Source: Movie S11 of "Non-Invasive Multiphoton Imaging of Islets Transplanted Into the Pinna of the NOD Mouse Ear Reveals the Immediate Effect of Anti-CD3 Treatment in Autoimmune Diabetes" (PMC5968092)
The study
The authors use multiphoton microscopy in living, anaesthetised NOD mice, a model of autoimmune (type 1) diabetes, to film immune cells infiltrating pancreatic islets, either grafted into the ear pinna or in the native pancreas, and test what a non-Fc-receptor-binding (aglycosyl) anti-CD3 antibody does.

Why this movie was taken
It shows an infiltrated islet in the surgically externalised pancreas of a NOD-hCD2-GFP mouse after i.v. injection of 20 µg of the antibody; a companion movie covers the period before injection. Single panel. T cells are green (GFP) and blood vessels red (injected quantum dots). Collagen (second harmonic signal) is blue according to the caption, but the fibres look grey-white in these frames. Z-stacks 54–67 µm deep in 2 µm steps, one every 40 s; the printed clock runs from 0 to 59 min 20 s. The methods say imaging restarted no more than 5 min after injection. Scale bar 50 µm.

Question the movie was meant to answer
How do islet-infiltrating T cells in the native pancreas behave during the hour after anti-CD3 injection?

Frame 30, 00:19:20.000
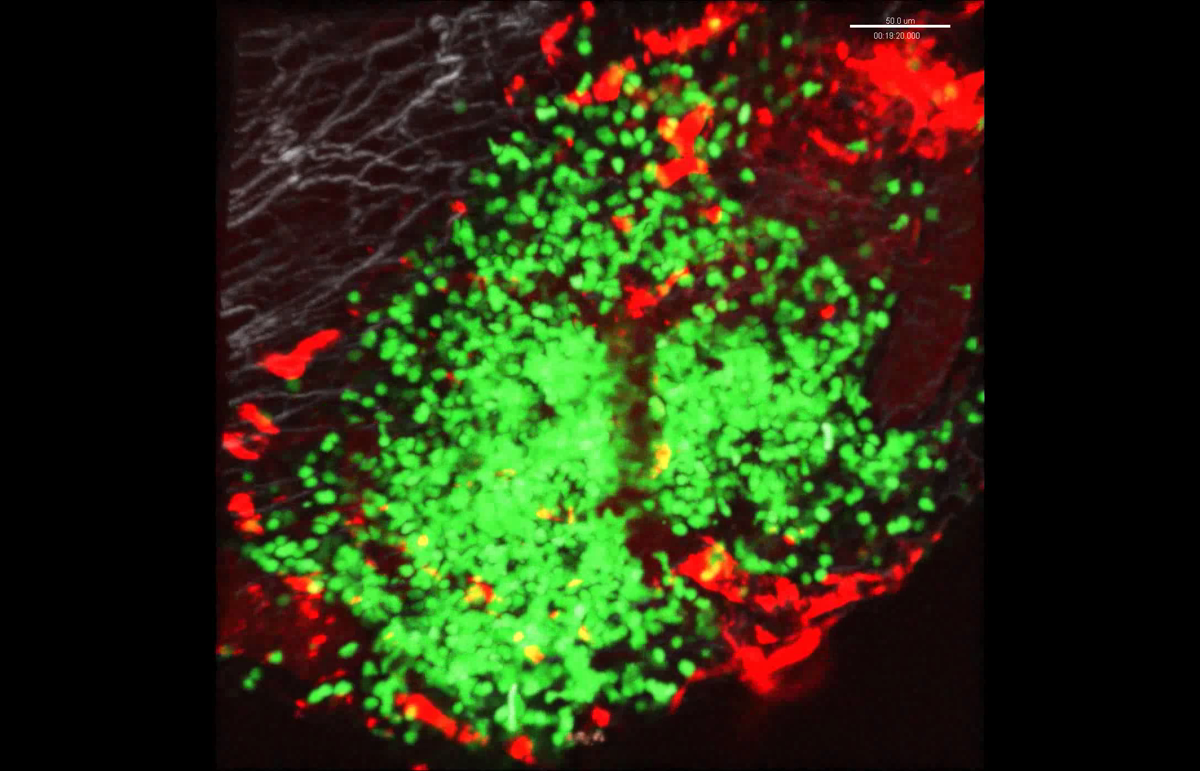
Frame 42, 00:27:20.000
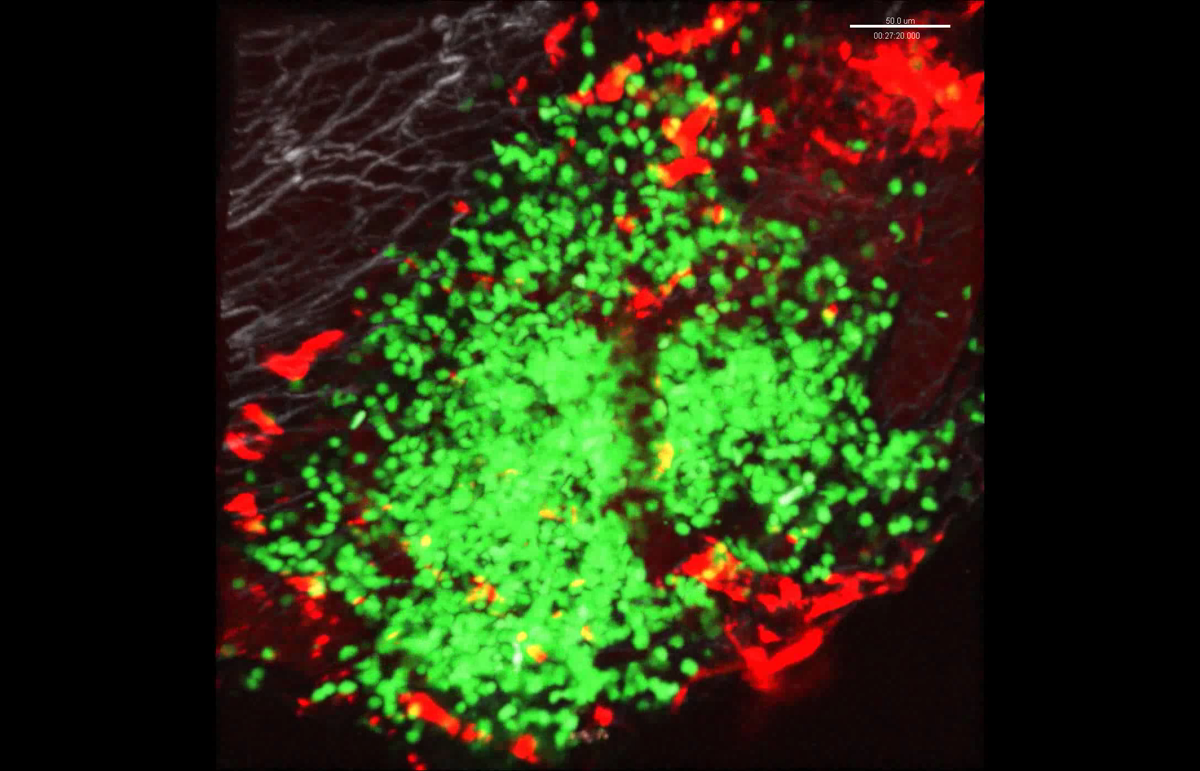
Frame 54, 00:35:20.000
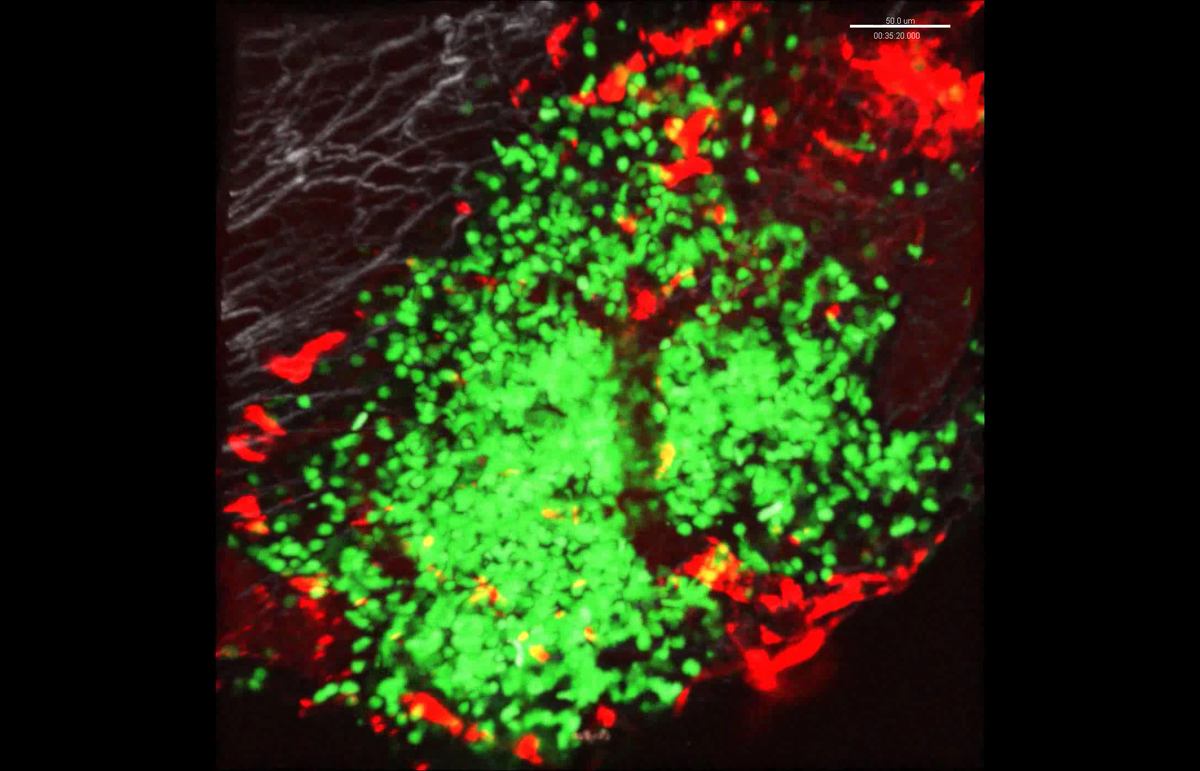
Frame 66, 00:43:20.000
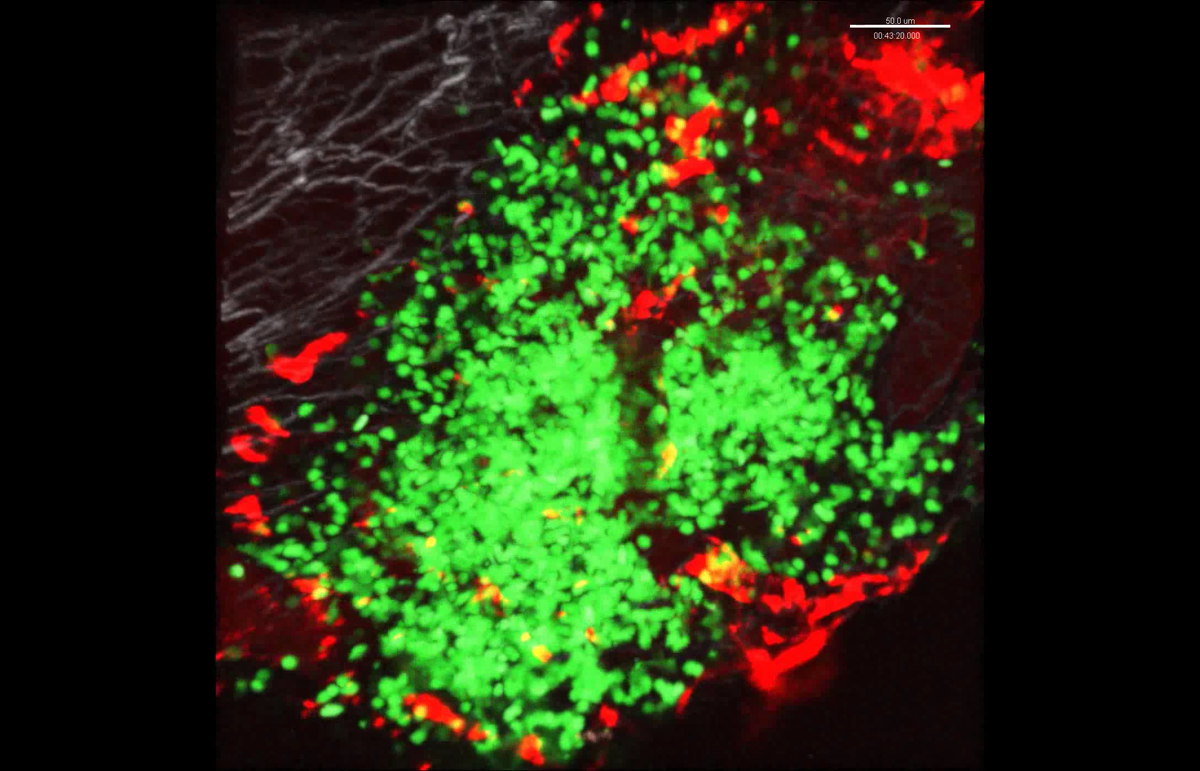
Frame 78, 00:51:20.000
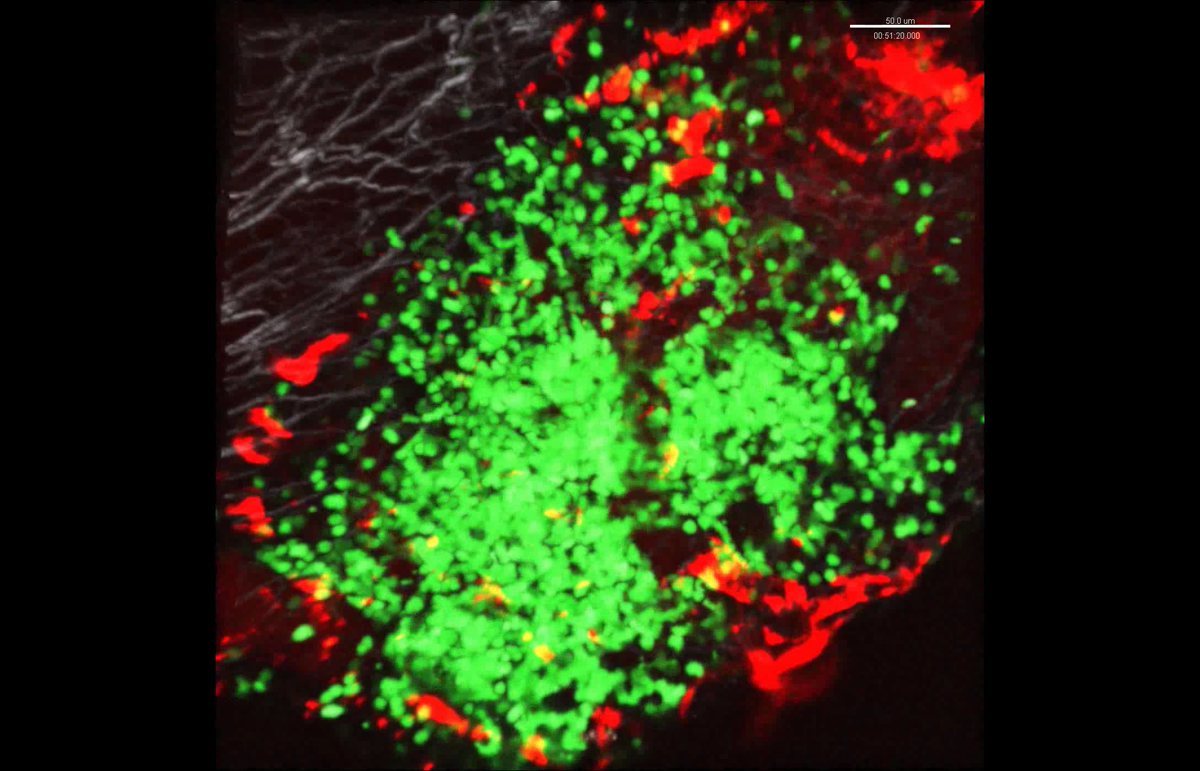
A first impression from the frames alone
A dot-bright body marked as vessel changes shape like a living phagocyte. Up to about frame 18 this body ends as a smooth bar. From about frame 21 it is lobed and star-like. A dark hollow appears in it around frames 62-67, and late on a line of dot-bright specks reaches from it toward the larger mass (clearest near frames 82-90). Neighbouring landmarks keep their places. A vessel lumen should not remodel this way in minutes, but a macrophage or dendritic cell that has taken up dots could. If so, part of the 'vessel' signal reports antigen-presenting cells, and the movie contains T cell-phagocyte encounters that were not analysed. A clot, a leak or a small depth change are alternatives.

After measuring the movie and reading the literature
One bright "vessel" dye body changes shape
In one inflamed mouse islet, one cell-sized body glowing with injected vessel dye puts out a spike and changes outline within an hour; it may be a dye-loaded immune cell, but no cell marker was present and a deforming plug inside a vessel is not excluded.

What cannot be tested comes first: these are colour projections without a cell label, so whether the body is a phagocyte is undecided.

The shape change is real, in one body. Between frames 20 and 22 it withdraws its lower end and puts out a spike that lasts until about frame 50; later small gaps open and specks gather beside it. Its outline is less stable than 7 of 7 other dot patches (0.73 against 0.84-0.93 at ten minutes), and in the lowest 15% of bright objects in 4 of 5 comparisons. Several measurements soften the first description. The hollow is tiny and still red, and the arm is nearly as changeable as the bulb. Growth in frames 1-6 is shared by the field. The fifth comparison is ordinary.

The companion movie of the same islet, S10, shows the true lumens: a dim, smooth, branching tree whose trunk is the 'cleft'. Registered on it, the body sits at the shoulder of the trunk's head beside a branch. In S11 it is at least three times brighter than the trunk (245, saturating, against 73). It is therefore not simply a stretch of ordinary dye-filled lumen. But in S10 it faded, as the lumen did, and showed no star or spike, so the remodelling repeats in 0 of 4 other movies opened.

A dot-loaded leukocyte fits the size, the place and the spike that holds. It also fits published work: islet macrophages hug vessels, reach into them, and take up injected 50 nm particles within ten minutes. The strongest evidence against is in the same movie. One bottom-edge body fills a curved path over frames 69-71, is gone one frame later, and refills it, which is best read as stop-and-go capillary filling. Bright signal is thus not a cell marker, and a plug deformed by flow remains a serious rival. I put a leukocyte at about 50%, a plug at 35%, and depth, overlap or leak at the rest.

The paper treats red as vessels and does not mention this body. The kind of event is already known; only the setting would be new. Contacts with T cells are not measured. No antibody effect is shown: bright objects as a group were less stable before antibody than after. Separate z-planes, or an endothelial label with a CX3CR1 or CD11c reporter, would decide.

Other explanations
(1) Intravascular plug of dots, platelets or leukocytes deformed by flow, about 35%. For: the body lies at or over a vessel mouth, and one bottom-edge body in the same movie fills a curved thin path over frames 69-71, is gone at frame 72, and refills the same path at frames 81-88 (1 body, 2 fillings), best read as stop-and-go capillary filling. Against: the spike and body hold place for many minutes. (2) Depth or focus change, about 8%: likely for frames 1-6 and for the S10-to-S11 size step (37 to 230 µm2, a check, after reframing); against it for frames 20-90, 7 of 7 other patches hold their outlines better, though depth itself was not measurable. (3) Overlap of several objects in the projection, about 5%. (4) Leak of dots, about 2%: edges stay sharp.

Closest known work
Nearest, opened: PMC5938291 (Zinselmeyer 2018). Islet macrophages sit against vessels, move filopodia constantly, reach into the lumen, and practically all hold i.v. 50 nm microparticles within 10 min. Same: a vessel-side body holding i.v. particles and changing shape in minutes. Differs: isolated islets of CX3CR1-GFP mice with a cell label; here living, infiltrated NOD pancreas, quantum dots, no label. Left as new: only the setting, in one unlabelled body. Also opened: PMC6365440, perivascular CD11c+ cells in NOD islets in vivo, with 86.6% of intravascular T cells in their contact zones; it uses dextran and a CD11c reporter. Abstract only: PMC8185276, PMC6321227.

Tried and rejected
Drift or shared focus as the whole cause. A dark, cell-sized hollow. A changing bulb against a fixed arm. The bottom-edge streak as a cell process: it is a separate body filling a capillary-like path. An antibody effect: median outline overlap of bright objects was lower before antibody (S10 0.815, 68 comparisons) than after (S11 0.88, 73 comparisons), and the movies are reframed. That bright bodies in general outlast the lumen dye: not counted, and this body faded in S10. T cell-body contacts were not quantified.

